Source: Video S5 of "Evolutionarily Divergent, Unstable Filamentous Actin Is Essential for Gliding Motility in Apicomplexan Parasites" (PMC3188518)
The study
The authors compare actins of Toxoplasma gondii and Plasmodium with conventional actins, change selected residues of the single Toxoplasma actin (TgACTI) to those of human muscle actin, and test what the changes do to actin in vitro and to living parasites.

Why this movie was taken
It is one of a set of films of gliding on glass by parasites expressing normal or altered actin. These are RH-strain tachyzoites of the DD-G200S line: besides their own actin they carry a second TgACTI copy in which glycine 200 is replaced by serine, fused to a degradation domain (DD) so that it accumulates only when the compound Shield-1 is present. Parasites had Shield-1 for 40 h, then were put in Ringer's solution on an uncoated glass coverslip. Single greyscale panel, no fluorescent marker described; the exact optics are not stated. One frame per second for 60 s (60 frames). No clock or scale bar visible in the frames supplied.

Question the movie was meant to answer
How does a parasite expressing this altered actin move over the glass, and what path does it follow?

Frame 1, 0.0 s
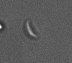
The system is a single *Toxoplasma* tachyzoite, a crescent-shaped cell that crawls without cilia, flagella or lamellipodia. From other work, its curved, slightly twisted form is held by spiral microtubules running back from the apical end beneath the inner membrane complex. In the narrow space between that complex and the plasma membrane, myosin A, anchored to the complex, pulls on actin linked to adhesins such as MIC2. Rearward movement of the adhesins, gripping the glass, drives the cell forward, apical end first. On glass, wild-type parasites glide in counterclockwise circles or in helices, or twirl upright on the posterior end (PMC3906025).

Native TgACTI filaments are unusually unstable: early purified preparations gave only short ones, while later imaging shows long filaments that treadmill rapidly (PMC10902351). Serine at position 200, as in muscle actin, is expected to stabilise them, so the film tests whether motility tolerates slower turnover. In other work, stabilising filaments with a drug shifts parasites from one-way gliding toward back-and-forth movement (PMC11631758). Shield-1 should have let the DD-tagged mutant accumulate beside the parasite's own actin, though nothing here reports its level.

The parasite now lies along the glass as an intact, smoothly bent crescent, a posture suited to circular or helical gliding rather than upright twirling. One frame cannot show whether it is moving, and its two tapered ends do not reveal which is apical. The compact bright body nearby may be another parasite, upright or rounded, but could be debris.

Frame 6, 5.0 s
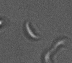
The first parasite barely moves for about three seconds, keeping its crescent shape and place. It then starts to creep along its own curve, gaining about 6–7% of its length in each of the last two seconds. Glideosome thrust is probably beginning to overcome its grip on the glass, with the end nearer the newcomer leading; two successive steps along the cell's own axis fit a slow start better than one brief jerk.

A second, longer body has meanwhile entered, covering roughly half a parasite length per second at first, then slowing. Its length and narrow waist suggest two tachyzoites end to end, perhaps still joined at their posterior ends after division. That speed would suit gliding, roughly 2–3 µm/s for a typical 7 µm cell. However, the body advances largely with its convex flank leading, whereas gliding pulls a cell along its axis, so drift or one partner swinging the other is possible.

The compact body at the border fades and reappears, which favours a rocking or twirling parasite over stuck debris.

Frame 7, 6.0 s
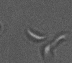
The crescent-shaped parasite is now gliding: in one second it advances roughly 40% of its length, about 3 µm/s if it is a typical 7 µm cell. The end nearer the newcomer leads and is therefore probably apical. The rear slides into ground the body has just vacated, and the long axis turns counterclockwise as viewed, keeping the same bend. Travel along its own curve is what rearward-pulled adhesins should produce, and it argues against drift or a brief jerk. After seconds near rest, the quick start suggests that adhesive grip gave way or that thrust built up, though neither can be seen.

The longer body keeps advancing sideways and bends more sharply at its waist, its lower part becoming short and blurred, perhaps tilting off the glass. The two parts moving unequally fits flexibly joined partners, but the lower one moves toward the waist. If they are joined at their posterior ends, it is more likely being carried than gliding forward.

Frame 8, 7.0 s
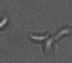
The crescent-shaped parasite sustains its glide and traces the start of a circle. It advances another 20–30% of its length, somewhat less than in the previous second, and turns roughly 25° counterclockwise as viewed. Its rear follows the track of its front, and the path bends about as tightly as the body, so the fixed body curvature probably helps set the path while myosin-driven adhesins supply thrust. Two successive seconds of axial travel show a working motor, but native actin is also present, so tolerance of G200S remains an inference.

In the apparent pair, both partners shift together by about 40% of a crescent length in nearly the same direction, and the farther one moves obliquely to its own axis rather than along it. Two differently oriented cells travelling alike fit carriage by the fluid or by an unseen pull better than either one gliding and towing the other.

The compact body at the border now shows a curved, tapered end, so it is very probably a parasite that has swung down onto or across the glass, perhaps between upright and flat postures.

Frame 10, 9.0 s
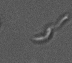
The crescent-shaped parasite's glide brakes almost to a stop as the apparent pair meets its leading end. After advancing at roughly 20–40% of its length per second, its trailing tip gains a little under 20% by 8 s, swinging slightly outward, and then only about 5% by 9 s. Contact with the other cell probably blocks or levers its front, though loss of adhesion or motor force at that moment is equally possible.

The blurred partner moves up against the crescent, overlapping its front at 8 s. By 9 s the two make one continuous arc about a third longer than the crescent was, so this is probably two overlapping cells, not one stretching.

The farther partner travels another 85% or so of a crescent length in the two seconds, at an almost steady pace and oblique to its axis, with the nearer one keeping up across a faint bridge. Moving together supports a physical link, and steady off-axis travel favours drift over gliding.

The border parasite holds until 8 s, then leaves view within a second.

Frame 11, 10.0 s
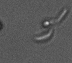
The joined outline at 9 s resolves into separate cells, confirming that the crescent-shaped parasite had overlapped its neighbour rather than stretched. Once clear of it, the crescent edges forward again: its trailing tip gains roughly 10% of a body length along its curve, and its front extends past the contact site. Resuming as soon as the neighbour lifts away suggests its motor stayed active and that contact held it back, though a brief loss of grip remains possible.

The blurred partner now appears as a compact bright body, probably a tachyzoite tipped nearly upright and seen end-on; rounding up within a second is less likely. A faint bridge still points from it to the farther partner, which has straightened and moved about a third of a crescent length, partly sideways. Flexibly joined cells carried together and swinging one another would fit, but neither cell's propulsion can be isolated.

A dark rim growing at the opposite border suggests the departed parasite stayed close by.

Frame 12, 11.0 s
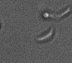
The crescent-shaped parasite continues its counterclockwise glide and is slowly regaining pace. Its trailing tip gains about 15% of a body length along its curve, its front somewhat less, and its axis turns roughly 10°. This is still well below its speed at 6 s although its neighbour has now moved clear, so contact cannot be all that limits it. Intermittent adhesion or uneven thrust could explain the slow recovery, but nothing here ties it to G200S actin.

The apparent pair swings clockwise by about 20°. Its compact partner sweeps some 50% of a crescent length, while its distance from the farther partner's outer tip hardly changes and the faint bridge moves with them. This coordinated swing strengthens the case for a physical link. The compact partner, still probably near end-on, looks carried rather than gliding; it keeps the same heading and nearly the same speed it had before the overlap, which suits drift, with the farther partner perhaps dragging on the glass as the pair turns about it.

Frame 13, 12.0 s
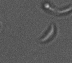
The crescent-shaped parasite speeds up again along its counterclockwise circle: both tips advance roughly 20% of a body length, about 1.5 µm/s if it is a typical 7 µm cell, while its axis turns nearly 20°. No neighbour touches it, so the pickup after the slow second fits fluctuating thrust or adhesion. Its trailing tip swings slightly outside its earlier track, suggesting that the rear grips the glass weakly and slips outward as the body pivots. If sustained, this turning rate would close a tight circle in about 20 s.

The apparent pair continues its clockwise swing, and its compact end sweeps about half a crescent length. That end now leads into a distinct tapering stalk pointing toward the farther partner. This changes my near-end-on reading: bulb and stalk are probably one tilted tachyzoite with an end off the glass, still carried by its partner or drifting. The farther partner's outer tip has left view, so its propulsion cannot be judged.

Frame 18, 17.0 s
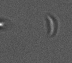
The crescent-shaped parasite keeps gliding along a counterclockwise arc, now free of neighbours, but at a slower average pace and in steps. Over five seconds it advances about 70% of a body length, about 1 µm/s for a typical 7 µm cell, and the axis turns nearly 50°. It moves about 10% of its length in each of the first two seconds, lunges by nearly a quarter at 14–15 s, almost stops in the next second, then steps forward again by nearly a fifth. My 20 s circle was too quick an estimate; this pace would need nearly 40 s. The unchanged bend and slight outward slip of the rear still fit thrust along a curved cell with weaker posterior grip. Uneven adhesin engagement or motor output may set the steps, though neither is visible.

The suspected pair moves out of view by 17 s. Its bulb lengthens into a curved body within one second, supporting a tilted tachyzoite swinging flatter against the glass.

The border parasite repeatedly slips in and out of view, reappearing brightly at 17 s. This fits rocking or twirling near one spot, though its attachment is hidden.

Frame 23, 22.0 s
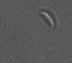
The crescent-shaped parasite keeps gliding counterclockwise, more slowly again but evenly. In five seconds both tips advance about half a body length, roughly 0.7 µm/s for a typical 7 µm cell, and the axis turns about 30°, a pace that would close a circle in about a minute. It advances about 10% of its length every second without a stall, so drive persists while speed falls. Fewer engaged adhesins or weaker motor output could explain this, and without a control in the same film it cannot be assigned to G200S actin.

The rear now follows the body's earlier track closely, with less outward slip than before, so it may be gripping better or simply swinging less at low speed. The concave side stays on the inside of the turn with no sign of a roll, which favours circular over helical gliding. In other studies wild-type tachyzoites also circle counterclockwise (PMC3906025), so handedness appears preserved.

The border parasite vanishes, then reappears at 21 s almost where it was at 17 s before fading again, strengthening the case for twirling or rocking around a fixed attachment.

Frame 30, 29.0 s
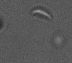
The crescent-shaped parasite keeps circling counterclockwise, but its glide is again stop-and-go. Over seven seconds both tips advance nearly 60% of a body length, about 0.6 µm/s for a typical 7 µm cell, and the axis turns a little over 30°. It stops from 23 to 24 s and again from 25 to 26 s, edges forward to 27 s, and otherwise moves in steps of 10–15% of its length, so the steady creeping noted at 22 s has not lasted. Its bend persists and its rear largely retraces the body's path. Adhesins engaging and releasing in bursts, or uneven motor output, would fit, but nothing assigns the pauses to G200S actin.

A blurred, round body, probably an unattached parasite or debris above the glass, travels over a crescent length in one second, too fast for ordinary gliding. A fainter one moved similarly at 23–24 s, suggesting a current. The crescent's slow, turning path through it supports attached, self-driven motion. The earlier pair had travelled in nearly this same direction, so drift becomes the likelier cause of its passage.

The border parasite still flickers in and out near one place, consistent with rocking or twirling.

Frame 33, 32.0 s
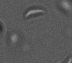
The crescent-shaped parasite speeds up again without breaking its counterclockwise arc. In three seconds its tips advance roughly 40–50% of a body length, about 1 µm/s for a typical 7 µm cell, and its axis turns about 30°. The middle second is slower, but there is no full stop. Recovery to about twice the recent pace argues against steady exhaustion of the motor and suits fluctuating adhesin engagement or thrust.

Several blurred bodies now appear to stream together past it, the faster ones covering well over a crescent length per second and another about half that. Shared direction with different speeds is what a current slowing toward the glass would produce. The crescent's front curves partly against this flow, so attached, self-driven gliding is now hard to doubt. Its rear swings slightly outside the body's earlier track, as it did before 22 s. Because outward is also downstream, the current may be adding to weak posterior grip. Native actin could still supply the drive.

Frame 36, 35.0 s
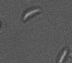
The crescent-shaped parasite keeps gliding counterclockwise but drops back to about half its recent pace, so the burst ending at 32 s was brief. In three seconds its tips advance roughly 20–25% of a body length, about 0.5–0.6 µm/s for a typical 7 µm cell, and its axis turns about 15°. It slows step by step, gaining most in the first second, rather less in the next, and almost nothing between 34 and 35 s. A blurred body carried about a crescent length in one second passes close to the leading tip at 33 s, but the crescent is not swept along with it and keeps moving for another second. Adhesins therefore still hold against the flow, while the later pause could reflect drag or fluctuating thrust. The rear again retraces the body's path.

Another parasite enters more fully from the opposite corner. It moves little until 34 s, then shifts by about a third of a crescent length, turns counterclockwise and looks straighter. Because tachyzoites are stiff, this may be a roll showing its curve edge-on, as in helical gliding, though the shift is partly sideways and downstream, so drift is possible.

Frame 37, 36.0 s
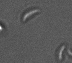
The crescent-shaped parasite creeps on along its counterclockwise arc after its one-second stop. Both tips gain about 6–7% of a body length, roughly 0.5 µm/s for a typical 7 µm cell, and its axis turns only a couple of degrees. Thrust therefore continues after the brief pause, with the same bend and no sign of a roll.

The newer parasite shifts about a third of a crescent length, turns roughly 10° counterclockwise, and regains a clear bend after looking almost straight. A stiff body changing its apparent curvature this quickly supports rolling about its long axis. Its convex flank leads part of the displacement, however, so helical gliding is not established, and a loosely attached cell tumbled by the current would fit at least as well. The curved end of another parasite comes into focus beside it, and the two may be travelling together, though no link is visible.

The bright body at the border reappears, still compatible with rocking or twirling.

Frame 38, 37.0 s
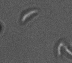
The crescent-shaped parasite takes another clear step along its counterclockwise arc. Both tips advance about 12% of a body length along the cell's own curve, roughly 0.8 µm/s for a typical 7 µm cell, and the axis turns about 4°. The leading tip bends inward with the turn and the rear follows, as circular gliding should look. A shift of the whole field would carry the cell without turning it, so this is probably glideosome thrust, at about twice the pace of the previous second.

More of the second newcomer comes into view, and the two now form an inverted V, their near ends almost touching across a faint bridge. The first moves about a third of a crescent length and the second less, with the gap between them kept small, which strengthens the case for joined partners, possibly daughters still attached at their posterior ends. The first looks shorter and more hooked near the junction, as a stiff cell tilting or rolling could. The first one's largely downstream travel favours passive carriage over gliding, though neither cell's thrust can be isolated.

The border body has gone dark again at the same place, still compatible with rocking or twirling.

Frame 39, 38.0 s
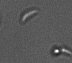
The crescent-shaped parasite stops abruptly: after the clear step of the previous second, its tips move only a few percent of a body length, and slightly backward rather than along its curve. This is another pause in its stop-and-go glide. It stays put while its neighbours move, so it is still holding onto the glass, and thrust has probably lapsed or is balanced by grip and drag.

The first newcomer changes within one second from a hooked crescent to a compact bright spot. Like the earlier pair's compact partner, it has most likely tipped nearly upright and is seen end-on. This supports the tilting suggested at 37 s, but one frame cannot distinguish twirling from tumbling in the current. Its partner turns about 25° counterclockwise, its near end shifting about a quarter of a crescent length. The two stay close, but the faint bridge is no longer clear and their gap looks wider, so their physical link remains unproven.

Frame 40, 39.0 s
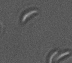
The newcomer that looked like a compact bright spot swings down within a second and lies flat as a curved tachyzoite, confirming that it had been tipped nearly end-on, not rounded up. One of its ends stays almost where the spot was, so it probably pivoted there, as a parasite held at one end would. That makes pure tumbling in the current somewhat less likely, but a single swing is not twirling.

Its partner apparently turns about 60° counterclockwise and now lies whole and roughly parallel beside it, with a clear gap and no visible bridge. This side-by-side arrangement weakens my 37 s suggestion of a posterior junction, although a link at the hidden lower end of the first cell cannot be excluded. The speed of the turn fits swinging or passive rotation better than gliding along its own curve.

The crescent-shaped parasite stays paused, its tips essentially unmoved, so adhesion still holds while net thrust is absent or balanced.

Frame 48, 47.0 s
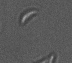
The crescent-shaped parasite extends its pause into an almost complete stop. Over eight seconds it shifts only about 10% of a body length, nearly all of it in one small step at 42–43 s, so glide averages about 0.1 µm/s or less for a typical 7 µm cell and is absent in most seconds. Its bend and position persist, so adhesion still holds it to the glass, while thrust has lapsed or adhesins are no longer turning over productively. Earlier recoveries mean this need not be permanent, and this film alone cannot blame G200S.

The two newcomers keep swinging through changing angles without separating. One becomes a bright bulb with a stalk at 42 s, tilted off the glass, and a faint bridge joins it to its partner. The two meet in one continuous outline at 43 s, lie flatter at 44 s, then re-form an inverted V. This revives the flexible link I doubted at 39 s, though which ends are joined is uncertain. Together they travel nearly a crescent length across the direction in which the blurred bodies streamed at 28–33 s and slightly back against it. Drift alone explains that poorly, so a partly anchored pair in which at least one cell pulls or twirls is more likely, although their motion is too irregular to call circular or helical gliding.

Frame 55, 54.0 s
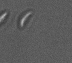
The crescent-shaped parasite escapes its long pause and resumes its counterclockwise glide, so its motor and adhesion were only held in check. An advance of about 10% of its length at 49 s is undone by 50 s, when both tips slide back about 15% of a body length along the cell's own curve and the axis turns back about 10°. It regains that ground by 53 s, then steps forward nearly 20% in one second, roughly 1.2 µm/s for a typical 7 µm cell, turning about 12°. Its rear moves with its front and the bend is kept. The axis turning with each slide shows that the cell moved along its own curve, which a shift of the whole field would not produce. This stall, recoil and release would fit thrust straining against an adhesion, perhaps at the rear, that finally lets go. A brief reversal of actin-driven traction is the alternative: back-and-forth gliding becomes commoner when parasite actin is stabilised (PMC11631758). Neither adhesins nor actin are visible.

The border parasite, possibly the earlier one, appears as a compact bright body at 49–50 s and lies elongated and flat by 52 s, supporting a swing from nearly upright.

The newcomer pair slides out of view with one partner leading roughly along its own axis at 47–49 s. A faint drifting body crosses at about two crescent lengths per second on a very different heading at 48–49 s, so the current is still running and the pair is not simply carried by it; the leading partner is probably gliding and dragging the other.

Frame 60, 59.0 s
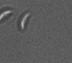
The crescent-shaped parasite is still gliding counterclockwise in the film's closing seconds, but slowly. Both tips advance about 15–20% of a body length in five seconds, roughly 0.2 µm/s for a typical 7 µm cell, and the axis turns about 12°. It barely moves in the first second after its release, creeps forward mainly until 58 s, then slows again, so the release restored only weak net thrust. The bend and turning direction persist, and since the start its axis has turned about 310°. The path is therefore a stop-and-go circular glide that does not quite close, but this film alone cannot credit or blame G200S, because native actin is present and no control parasite is in view.

The border parasite pushes farther into view, its tip advancing about 25–30% of a crescent length while its visible part turns clockwise and looks more curved. Gliding with a roll is possible, but pivoting or drift is too, since its other end is hidden.

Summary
A *Toxoplasma* tachyzoite glides when myosin beneath its membrane pulls actin-linked adhesins rearward against the glass; this is known from other work, and none of these molecules is visible here. The crescent-shaped parasite barely moved until about 3 s, crept to 5 s, then advanced at up to roughly 3 µm/s (assuming a 7 µm cell). It turned counterclockwise, concave side inward. Another cell overlapped its front at 8–9 s, when it almost stopped, and it continued afterward.

From 10 to 37 s it crept, paused and accelerated repeatedly, including a burst at 29–32 s while blurred bodies streamed past. From 37 to 53 s it made almost no net progress, a stall that included a brief backward slide at 50 s. It stepped forward by 54 s and moved slowly to 59 s. Its bend persisted, and its rear mostly followed its front, as expected if thrust acts along a stiff, curved cell. Retained attachment and repeated recovery suggest intermittent thrust or adhesin turnover rather than permanent motor failure. One apparent pair passed through on the current's heading; a second crossed that current and was probably pulling itself.

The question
The movie answers the path question clearly for this one parasite: it glides counterclockwise in a tight, stop-and-go, near-complete circle. Its axis turns about 310° in 59 s: over 80° in the first 10 s, but only about 30° in the last 22 s. The circle does not quite close, as the cell ends beside its starting place. I saw no convincing helical glide or twirl by this cell.

A companion film of a DD-wild-type parasite, treated alike, gives a reference. That cell circles the same way with the same radius relative to its length, but closes a circle in about 36 s and turns about 690° in the same time, covering roughly twice as many body lengths. It too pauses, once for about 5 s, so pausing alone is not the difference; this DD-G200S cell pauses more and for longer (about a third of its seconds against a tenth). One of the other DD-G200S films shows a stall of over 20 s. This fits altered actin weakening sustained gliding while leaving handedness and path shape intact, but these are single cells, mutant level is unmeasured and native actin is present, so the effect of G200S is only partly answered.

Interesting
1. The parasite stalled, recoiled about 15% of its length at 50 s and moved forward by 54 s. Its axis turned back with the slide, so it moved along its own curve and the field did not simply shift. The wild-type cell shows no backward step. Thrust may strain against an adhesion that releases late, or traction may briefly reverse, since drug-stabilised actin favours back-and-forth gliding in other work (PMC11631758). The recoil is certain; the mechanism is a guess. Traction-force or adhesion-contact imaging, with Shield-1-free and DD-wild-type controls, would test it.

2. Two V-shaped pairs moved together, with faint bridges at 10 and 37 s. They may be daughters still joined posteriorly, perhaps through incomplete separation. I am moderately confident of a link, but not of which ends join. Apical and membrane markers would show this, and counting pairs with and without Shield-1 would test an actin effect.

3. The circle's radius, a little under 0.9 of the visible body length, is close to but slightly tighter than the body's own bend, and matches the wild-type cell's. Stiff cell shape may therefore guide the path, while actin sets how steadily it is travelled. Confidence is moderate with so few cells. Measure body and path curvature across many parasites, including ones with altered cortical microtubules.

